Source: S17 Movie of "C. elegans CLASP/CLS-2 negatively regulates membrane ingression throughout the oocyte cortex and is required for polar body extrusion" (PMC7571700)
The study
The authors film live C. elegans oocytes, control or lacking one of three proteins needed for normal meiotic spindle assembly (CLASP/CLS-2, kinesin-12/KLP-18 or katanin/MEI-1), to ask how spindle structure relates to the contractile ring that pinches off the first polar body.

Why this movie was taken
It is one of two mei-1(RNAi) examples in the contractile ring series. MEI-1, part of a microtubule-severing complex, was knocked down by feeding RNAi. The oocyte was cut out of the worm (ex utero) and filmed in meiosis I by spinning disk confocal. Green is NMY-2::GFP (non-muscle myosin II); magenta is mCherry::H2B (histone, chromosomes). Left panel: both channels; right panel: green only. Stacks (1 µm steps) were projected in 3D and rotated to look down on the site of the contractile ring. The methods give one stack every 10 s; 29 frames. No clock or scale bar is seen in the frames checked.

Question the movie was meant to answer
After MEI-1 knockdown, how is NMY-2 arranged near the chromosomes during meiosis I, and how does this arrangement change over time?

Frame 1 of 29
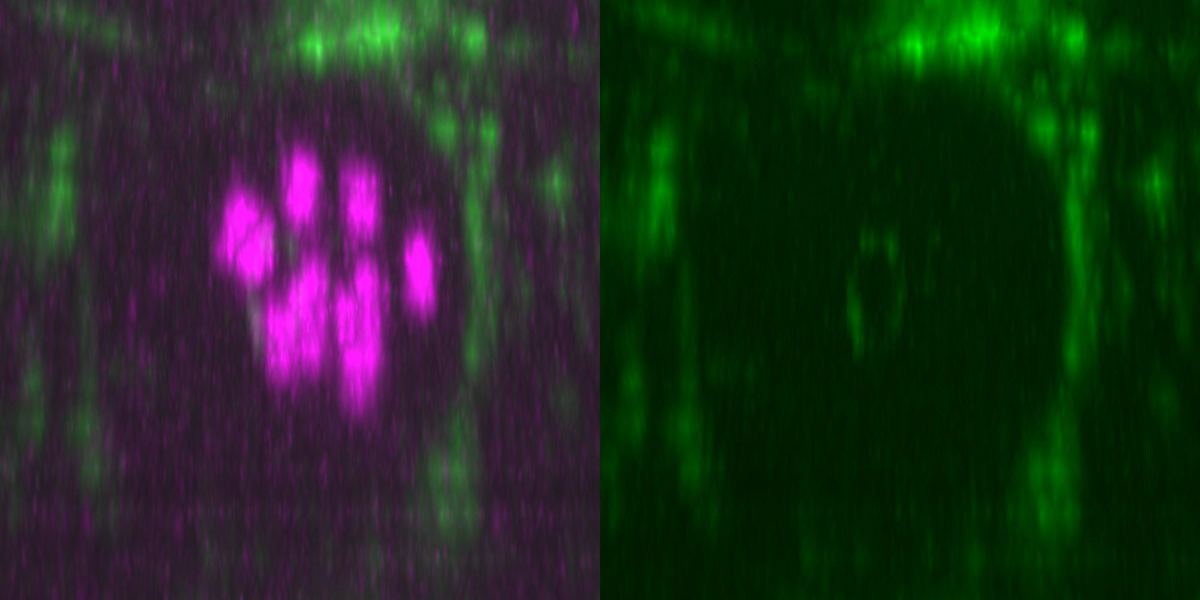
A worm oocyte in meiosis I must discard half its chromosomes into a tiny polar body. Normally six bivalents align on a small acentrosomal spindle held against the cortex. At anaphase, RhoA signalling assembles actin and NMY-2 into a ring over the spindle; cortical contraction and ring constriction then enclose one chromosome set and pinch it off. MEI-1/katanin severs microtubules and is needed for a bipolar spindle, so its knockdown tests whether a ring can still form and close when spindle organisation is badly disturbed.

Here the chromosomes sit in about six or seven separate or overlapping H2B masses, with no two clear sets moving apart; overlap in this projection prevents a count of bivalents. NMY-2 is strong in patches and strands of the surrounding cortex but sparse in the zone over the chromosomes. Those surrounding patches are the likely raw material for a ring, because they already border a zone wide enough to hold the whole cluster. A faint, broken oval also lies over part of the chromosomes. It is much narrower than the cluster and far dimmer than the cortical myosin, so it could not surround the chromosomes; one time point cannot show whether it belongs to the oocyte's cortex at all. Whether the outer patches join up and close in remains to be seen.

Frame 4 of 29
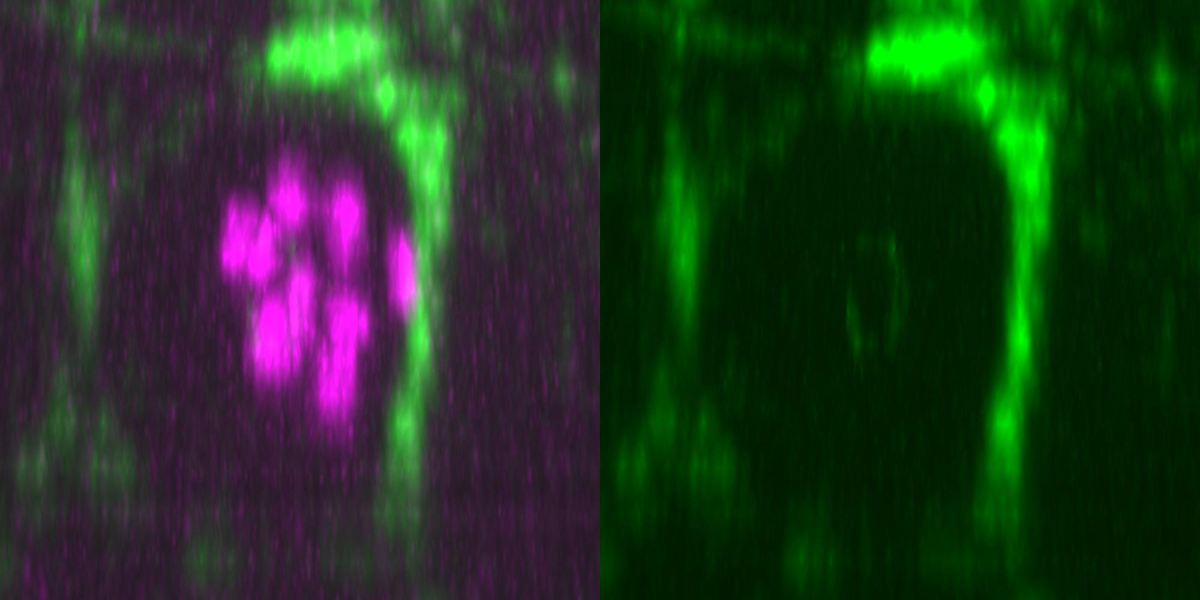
The oocyte is gathering myosin into a large contractile band at the edge of the cleared cortex, and that band is starting to close in on the chromosomes. Over about 30 s, the scattered NMY-2 patches on one flank merge into a strong, nearly continuous band that bends into a bright cap at one end. This flank moves inward several times farther than the chromosomes shift, so the outermost H2B mass now meets or overlaps it in projection. The opposite flank remains patchy but also edges inward, and the far end is still weak, so the ring is incomplete and lopsided. RhoA-driven actomyosin assembly and cortical flow probably both contribute. The band is wide enough to surround the whole cluster.

The small inner oval keeps its size and its place while the band and chromosomes move past it, so it is not following the contracting cortex and may not belong to it. The chromosomes still show no separation into two sets, but their cluster is already about a tenth narrower, before most of it has met the band; drawing together within the spindle mass, or rotation, could do this.

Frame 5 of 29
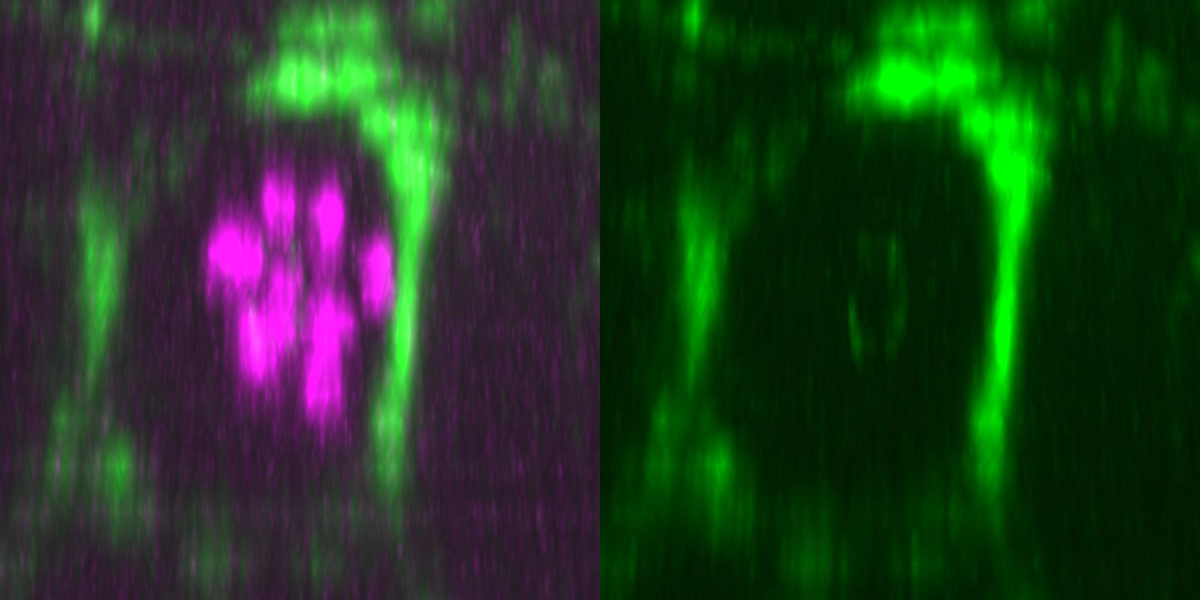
The oocyte is now narrowing its myosin band from several sides, which fits true constriction better than drift. Over about 10 s the two NMY-2 flanks move toward each other and the capped end moves inward, reducing the width between flanks by roughly a tenth. The strong flank also thins into a tighter cable along its middle, as expected if myosin is pulling actin filaments into alignment. More NMY-2 appears just outside the cap, probably carried in by cortical flow or newly recruited. The opposite flank is still patchy and the far end weak, so the ring remains open.

The chromosomes shift away from the strong flank, the nearest H2B mass most of all. It no longer overlaps the band, so the previous frame's contact need not mean attachment. The band or cytoplasmic flow may be displacing them. The small inner oval persists without following the chromosomes, arguing against a chromosome-bound structure, and does not visibly constrict.

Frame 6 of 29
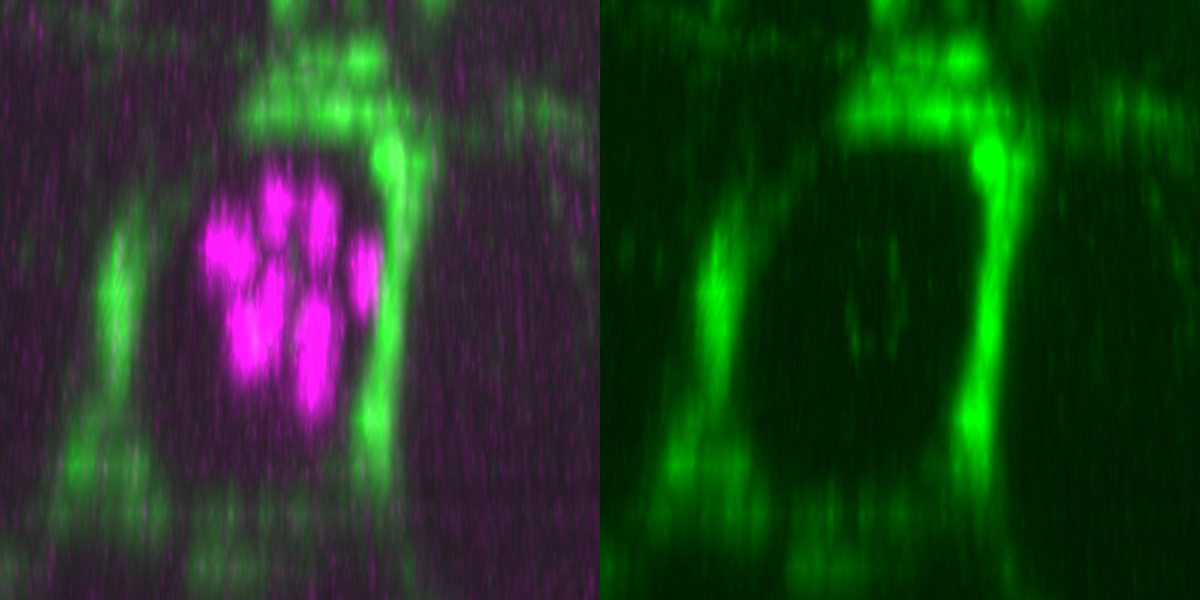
The oocyte keeps constricting the outer ring at about the same pace while linking its separate parts into a more continuous loop. In about 10 s, the two NMY-2 flanks again close the gap between them by roughly a tenth, and the capped end advances toward the chromosomes. The weaker flank brightens and now sends a faint arc toward the cap, while dim myosin begins to span the far end. A compact knot forms where the cap meets the strong flank, and the cap's inner edge straightens. These changes suggest that contraction is gathering cortical myosin into the rim, although local recruitment could contribute.

The chromosomes shift slightly together, away from the strong flank, which follows and nearly meets the outermost mass. They still show no separation into two sets, but the cluster has been narrowing steadily and is now about a sixth narrower than at the start. Shared inward flow, drawing together within the disorganised spindle, or rotation could explain this, so the ring is advancing without visible segregation. The inner oval stays where it was and does not shrink, unlike a constricting ring.

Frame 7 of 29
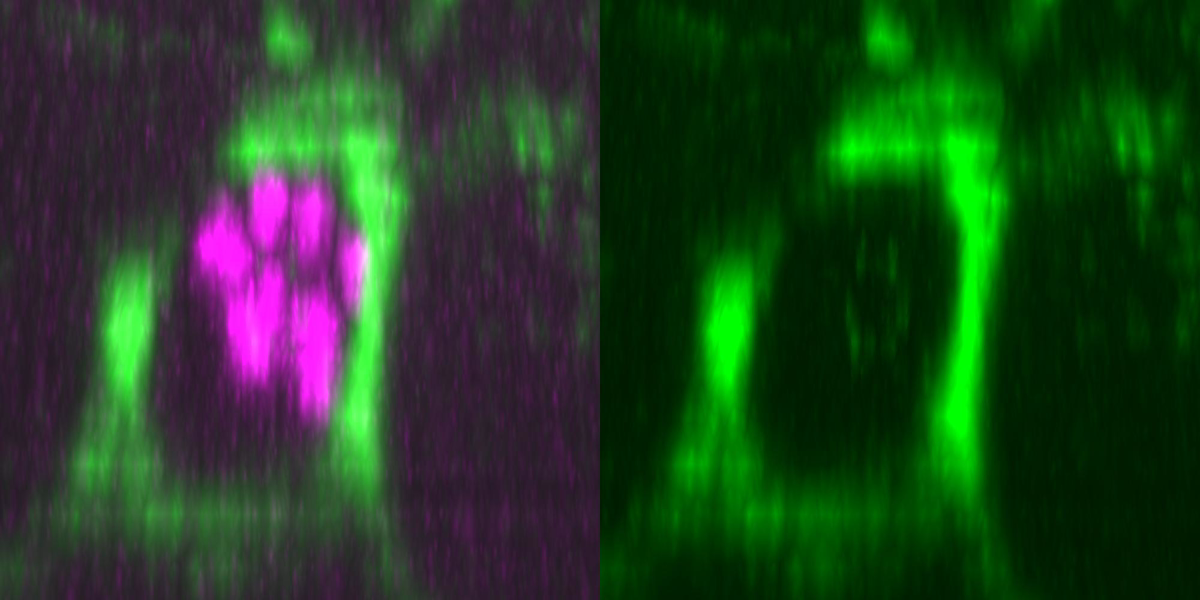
The oocyte's ring is now closing from all sides, and the cap has reached the chromosomes. In about 10 s the two NMY-2 flanks narrow the gap between them by a little more than a tenth, roughly the earlier pace or slightly faster. The cap advances until it abuts the nearest H2B masses. The knot at its corner spreads into the strong flank, which becomes thicker and brighter, while the weaker flank condenses into a compact bar. Dim myosin now spans the far end almost continuously. Contraction is probably concentrating myosin already present, with RhoA-driven recruitment adding more. Only the corner between the weak flank and the cap remains nearly open.

The strong flank moves farther than the outermost chromosome mass, so the two overlap again. The ring may be catching up with that mass, but this projection cannot show contact. The chromosomes still form one unseparated cluster. The faint inner myosin remains broken and does not close.

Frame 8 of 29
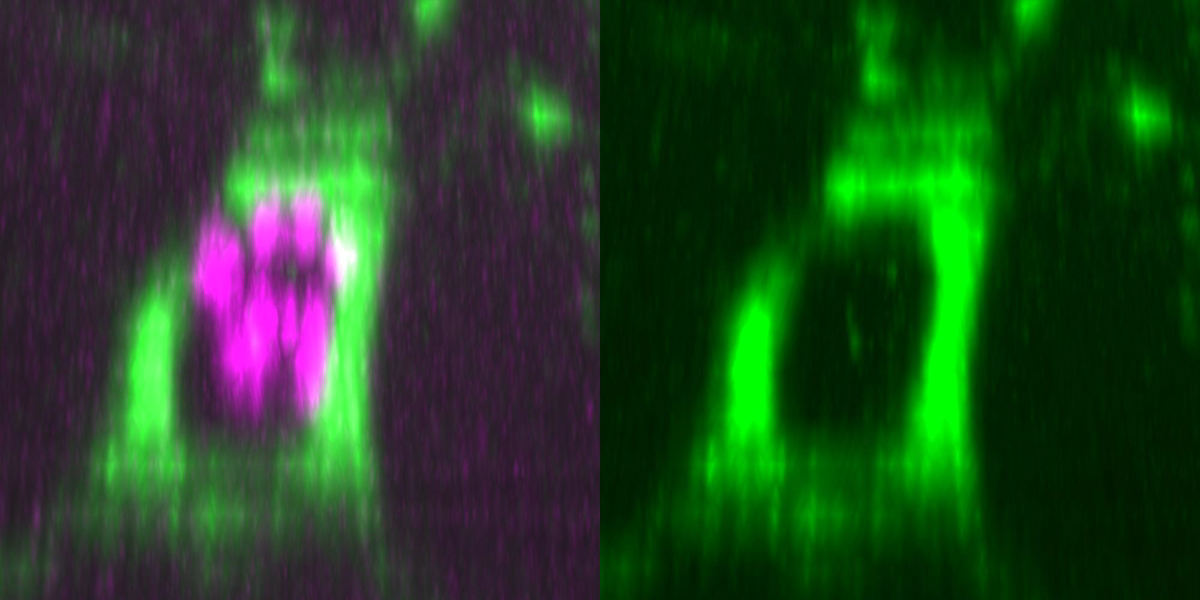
The oocyte's ring constricts faster in this step and becomes almost continuous. In about 10 s the gap between the NMY-2 flanks narrows by roughly a quarter, and its absolute closing speed is about a third higher than in the previous step. The cap and far end also close in, shortening the opening by a similar fraction. Both flanks thicken and brighten as they advance, which suggests that myosin is concentrated by shortening and probably also recruited. The weaker flank is now long and strong, and its faint arc reaches the cap, bridging the last open corner. More balanced myosin around the rim may be why closure speeds up.

The chromosome masses beside the strong flank shift inward while the opposite mass barely moves, so the cluster narrows again and is now about a quarter narrower than at the start, as if crowded by the ring; the narrowing began before the ring arrived, so crowding cannot be the whole cause. The cap and strong flank now overlap the outer masses, but projection cannot show whether the ring presses on them or passes at another depth. Two separated sets are still not evident. One side of the inner oval is harder to see, but the other keeps its place, so it is not closing with the ring.

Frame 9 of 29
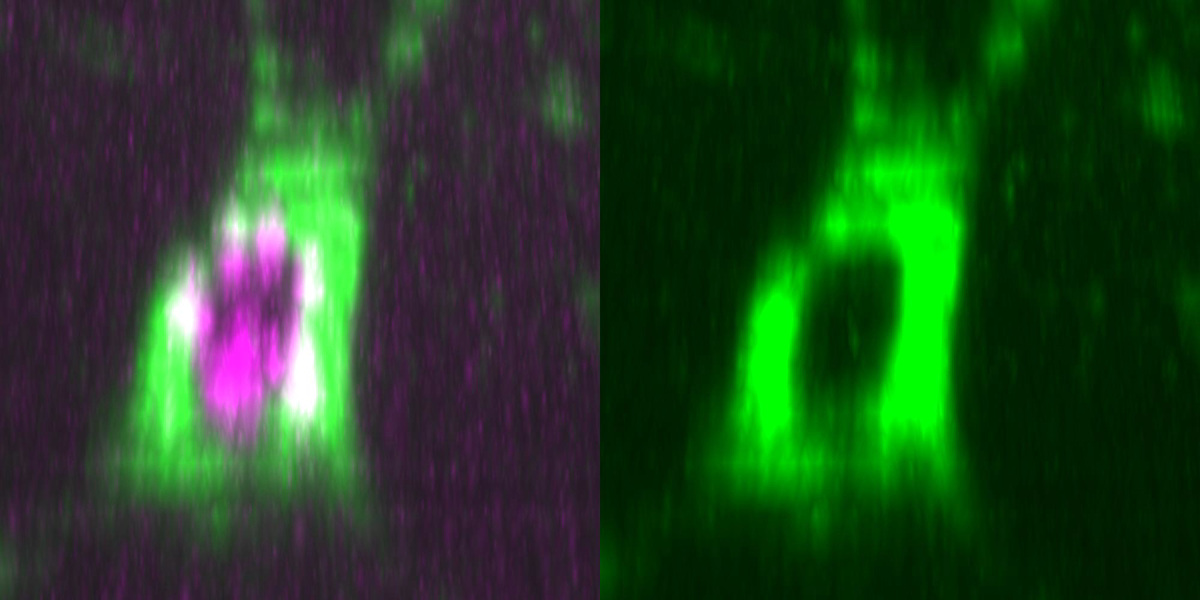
The oocyte's ring keeps closing at nearly the speed of the last step, only slightly faster, and is now narrower than the chromosome cluster. In about 10 s the opening between the NMY-2 flanks loses roughly a third of its width and about a quarter of its length; the fraction is large mainly because the opening is already small. The strong flank broadens and merges with the cap into one dense mass, while myosin fills in at the far end. Shortening should concentrate motors in the rim, and continued RhoA-driven recruitment probably adds more. Holding speed as the ring shrinks is typical of contractile rings; in first-division worm embryos it is explained by myosin building up per unit length (PMC6063732).

Most chromosome masses shift together toward the weaker flank, along with the advancing strong flank, and keep nearly the same spacing. The cortical strands beyond the cap shift partly the same way, so movement of the whole oocyte may contribute. H2B now overlaps the band on both flanks and at the cap. The cluster hardly compacts in this step although the opening shrinks, which weakens the idea of crowding. The ring probably lies at another depth and is closing above or below the outer masses, although it may still push the cluster sideways. No separation into two sets is evident, so what the ring will enclose is unclear.

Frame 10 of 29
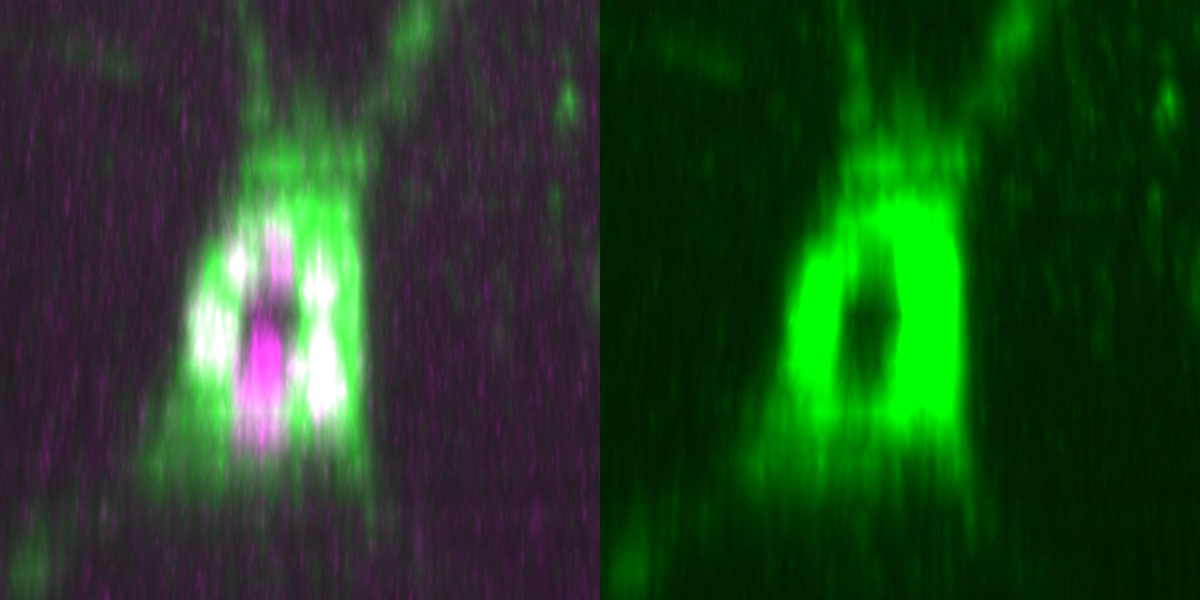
The oocyte's ring goes on closing but no longer gains speed. In about 10 s the opening loses roughly 40% of its width and at least that share of its length, leaving a narrow slit, yet the flanks approach each other somewhat more slowly than in the last step. Nearly all the narrowing comes from the weaker flank, which sweeps inward while the strong flank stays almost in place. The weaker flank also joins the cap across the last open corner, so myosin surrounds the opening, though the far end stays dimmer. The ring may be pulling in whichever side of the cortex yields more easily.

The chromosomes reverse direction and shift with the weaker flank, again keeping their spacing. They have now followed the faster flank in two successive steps, which would fit mechanical coupling, through direct pushing or shared flow. It would equally fit movement of the whole oocyte; measured against the chromosomes, both flanks close in this step, so the one-sidedness is uncertain. One large H2B mass and part of another lie over the slit; the others overlap the band, still without two separated sets.

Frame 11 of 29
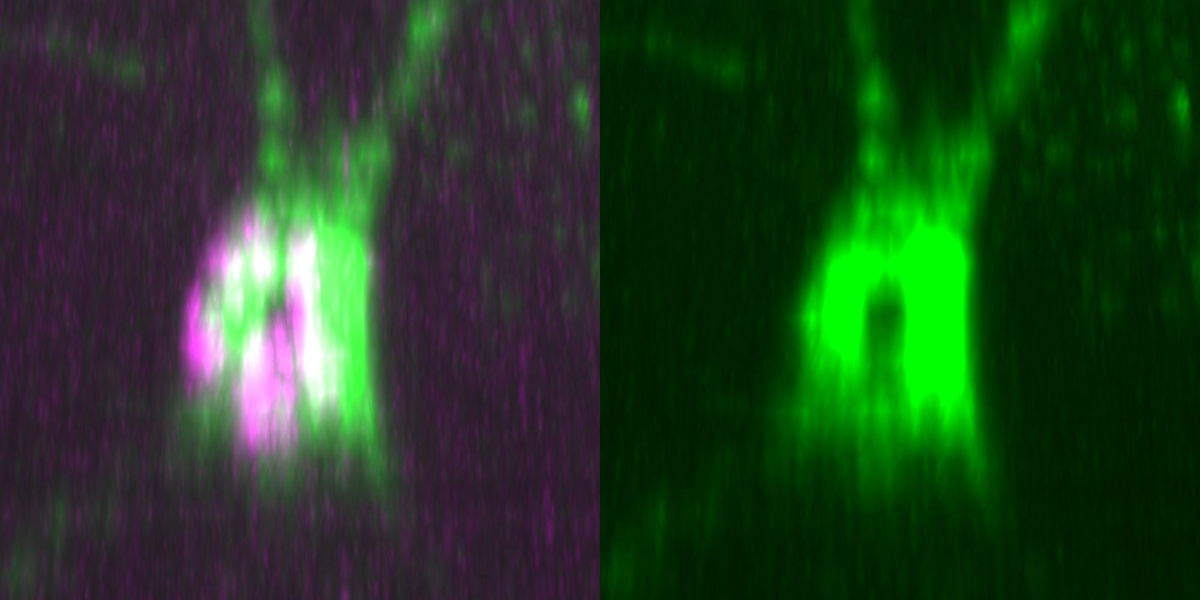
The oocyte keeps closing the ring mostly from the weaker flank, which now slides past a chromosome mass instead of carrying it along. In about 10 s the opening between the NMY-2 flanks loses roughly another 30% of its width, a little less than in the last step. The strong flank barely moves. The weaker flank and cap fuse into a dense arch, while the far end stays dim, so constriction remains lopsided. Myosin strands leading to the cap look sharper, perhaps because the ring pulls on the neighbouring cortex.

The outermost H2B mass overlapped the weaker flank before and now projects largely outside it, having shifted slightly outward as the flank moved in. This weakens my frame 10 case for mechanical coupling and supports the ring closing at another depth. The H2B masses look less distinct and overlap more, but the cluster stays about as wide. Any separation along the viewing axis would be hidden, so the ring's contents remain uncertain.

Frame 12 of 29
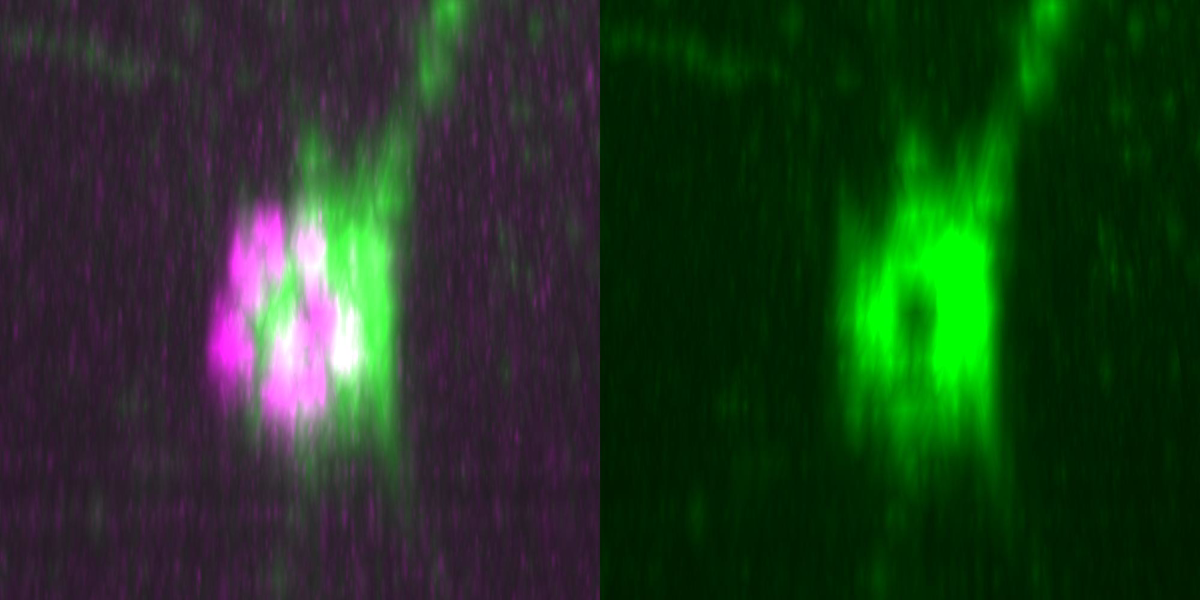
The oocyte's ring nearly stops narrowing in this step as its weaker side loses myosin. The opening between the NMY-2 flanks keeps about the same width, after losing roughly a third in each recent step, though its dark core shortens. The weaker flank shrinks from a dense bar to a small bright patch, and its arch to the cap dims, while the strong flank stays intense though slightly thinner. A neighbouring cortical strand remains bright, which argues against a general loss of signal. Myosin may be unloading as filaments disassemble, or this flank may have changed depth. Either could leave the ring unbalanced, but one step cannot show whether closure is failing.

Ring, chromosomes and nearby cortex shift together by a similar amount, so this is probably whole-oocyte drift. The cluster keeps its width and shows no two separated sets. Two H2B masses now project mostly outside the weaker flank, and only a small part of the chromatin overlies the opening. One myosin strand leading to the ring has largely faded.

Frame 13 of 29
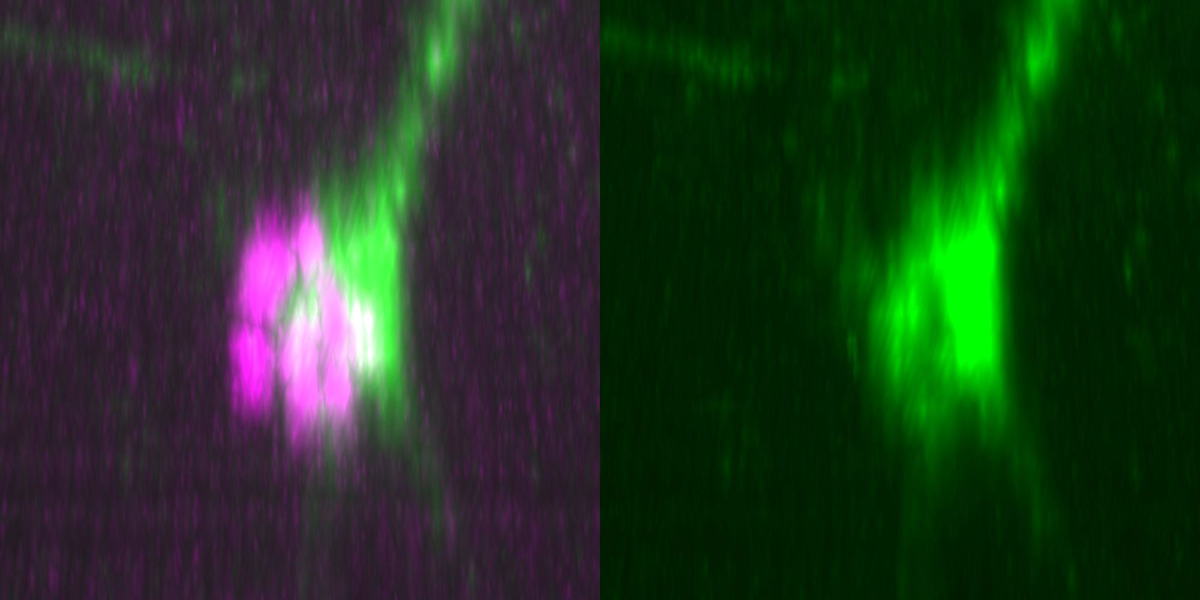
The oocyte's ring is now more a lopsided patch than an open loop. In about 10 s the gap between the NMY-2 flanks shrinks to a faint, narrow seam, as dim myosin fills most of it. The weaker flank breaks into thin streaks and dims further, extending the loss seen in frame 12, while the strong flank stays intense but becomes narrower. Closure and local myosin unloading could be happening together; the projection cannot show whether the membrane has sealed.

Myosin brightens along the strand between the strong flank and the neighbouring cortex, making a nearly continuous cable. Local recruitment, or tension from the unbalanced ring aligning cortical filaments, probably contributes.

The chromosomes shift together toward the strong flank, as does the weaker flank, while the strong flank's outer edge barely moves. This is not simple whole-oocyte drift, and revives the possibility of shared flow or coupling. Two H2B masses still lie outside the ring in projection, and separation into two sets is not evident.

